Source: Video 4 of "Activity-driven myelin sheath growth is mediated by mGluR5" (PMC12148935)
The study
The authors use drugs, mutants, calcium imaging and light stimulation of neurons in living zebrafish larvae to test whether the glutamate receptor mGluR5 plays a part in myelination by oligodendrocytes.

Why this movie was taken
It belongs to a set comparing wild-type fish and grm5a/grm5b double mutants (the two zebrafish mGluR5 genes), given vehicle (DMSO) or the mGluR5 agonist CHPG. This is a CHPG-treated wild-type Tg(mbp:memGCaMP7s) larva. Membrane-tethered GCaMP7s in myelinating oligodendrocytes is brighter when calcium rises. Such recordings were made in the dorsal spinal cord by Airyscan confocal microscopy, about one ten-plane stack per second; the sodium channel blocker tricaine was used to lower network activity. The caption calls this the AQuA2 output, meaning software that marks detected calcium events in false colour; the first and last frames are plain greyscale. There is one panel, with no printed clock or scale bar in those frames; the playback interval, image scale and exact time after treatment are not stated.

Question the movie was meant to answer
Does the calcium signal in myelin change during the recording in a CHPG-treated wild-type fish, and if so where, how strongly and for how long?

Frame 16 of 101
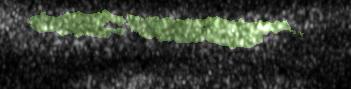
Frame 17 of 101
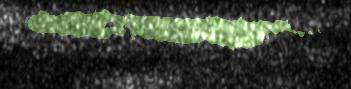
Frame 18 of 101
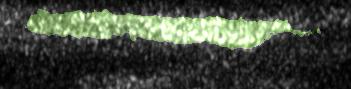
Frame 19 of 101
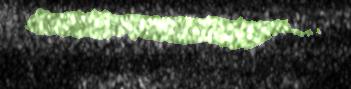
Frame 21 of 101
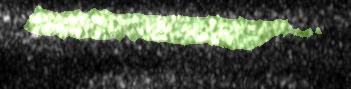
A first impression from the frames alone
Calcium switches on as a travelling front but switches off almost together. Frames: GCaMP7s jumps in the near segment at 16, brightens the middle at 17-18 and fills the far domain by 19-21, with no obvious loss of height. The fall from about frame 29 shows no matching order, so late-starting membrane has a shorter high phase. Inference: onset may spread regeneratively, while the end is set by something shared, such as loss of a common drive or IP3, or a volume-wide clearance switch. If each position ran its own fixed-duration release cycle, the fall should lag by the same few frames. Graded delays among separate sheaths, or slow sensor decay blurring the order of the fall, remain possible.

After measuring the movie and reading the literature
Myelin calcium switches on sequentially, off together
In one calcium event in one living fish, calcium rose along a stretch of myelin as a front lasting about 5 seconds, yet fell almost everywhere at once about 15 seconds later, so the end reached last stayed high for less time.

What could not be tested comes first: no blocker, no faster imaging, no singly labelled sheath, and one clear event in 1 of 4 independent recordings. The timing is measured; the cause is not.

The first reader saw calcium switch on as a travelling front and off almost together. For this event the pixels agree. The marked movie saturates under its overlay, so I used its raw partner, the same recording frame for frame, and followed 13 slices along the active stretch. Half-rise moves from frame 15.3 near the right end to 19.4 at the left, linearly, at constant height (dF/F 1.5-2.0). By the scale bar and time labels in Fig 4 that is about 3 um/s. The fall does not repeat this order: half-fall is frame 32.9, spread 0.9, trend +0.8 frames against -4.1 for the rise. None of 1000 simulated fixed-duration events looked like this; a simulated shared end did. Late-starting membrane was high for about 15-16 frames against 19-22.

Some measurements pull the other way. Template matching gives a 0.9-frame lag of the fall in the same order as the rise, and the near part decays faster than the far (tau 7.2 against 9.0 frames). An early parametric fit disagreed and was unreliable. So the fall is shared to within about one frame, not exactly. The simulation also assumed one pulse shape everywhere.

The stretch looks like one sheath about 17 um long, judged by its sharp ends. A shared end needs no switch: by hand calculation, diffusion could erase a four-frame head start before the fall, leaving the sheath to clear as one pool. A true stop signal remains possible, but the small step near frame 28 is weak evidence, since a neighbouring region dips at frame 29 too.

A CHPG-treated mutant event shows a staggered rise and nearly unordered fall, but overlapping sheaths and an unsettled baseline make it only suggestive. The two DMSO recordings give no clean test, so nothing is shown about drug or genotype.

Fig 4b prints this event and the fill can be seen there; the passages read discuss amplitude, frequency and duration, and Fig 4f averages over space. The nearest paper opened, PMC11151195, reports myelin calcium events without such order. Battefeld 2019, closest by title, was not opened. I judge this a real but single, probably ordinary, wave-then-mixing event, cheap to test in the authors' data.

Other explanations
1. Active shared stop (loss of a common drive or IP3, or a clearance switch), about 20%. For: decline steepens around frames 27-30 in all thirds. Against: the step is only 0.08-0.45 of plateau by slice, and a neighbouring region also dips at frame 29, so it may be frame-wide noise; mixing predicts the same picture.
2. Common external drive with graded local delay and no wave, about 12%. For: naturally shares an end. Against: linear smooth arrival from one end. Not excluded at about 1 s sampling.
3. Local duration nearly fixed but shortening with distance, or pulses of different shape, about 6%. My null assumed one shared pulse shape, so this is not excluded. Strictly fixed duration: about 2%; 0 of 1000 simulations.
4. Several sheaths with unrelated onsets, about 3%. Against: one outline, linear order.
5. Slow sensor decay hiding a lag, about 1%. The simulation used the recorded decay and still recovered about 3 of 4 frames.
6. Overlay, drift or focus, about 1%. Present in the raw partner; drift 0.2 px or less.

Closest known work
Nearest opened: PMC11151195 (passages): jGCaMP8s Ca2+ waves in myelinating oligodendrocytes of spinal cord cultures. Same: second-scale myelin events. Differs: gives frequency, duration and amplitude; no order of rise and fall in the passages seen. Left as new: the slice-by-slice comparison of rise and fall order, in one event.
PMC12148935 (source, passages and figures): the same event, order not analysed.
PMC4300085 (passages): model of propagating IP3-receptor waves; the known kind, not myelin; shared end not found in those passages.
PMC10767123 (passages): oligodendrocyte calcium and sheath extension; no wave kinetics found.
PMC11649242 (listing only): astrocyte calcium spreading past a spatial threshold.
NOT opened: Battefeld 2019 PMC6316190 (microdomain Ca2+ transients and waves in early internodes; by title the closest precedent; it may already show this); Baraban 2018 PMC5742537; Krasnow 2018 (attempt unavailable). A check opened an unrelated paper through a wrong id.

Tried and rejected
Parametric fall fit: rejected, amplitude and fall time traded off and hit bounds. Overlay intensity: rejected for saturation. Diffusion-like arrival: worse than linear. Step at frames 28-29 as proof of a switch: not accepted; small, and a neighbour dips at 29. Mutant CHPG movie as a repeat: only suggestive. Exactly zero fall lag: not claimed; template matching gives 0.9 frame in the rise order. Searches found nothing on rise-versus-fall order.

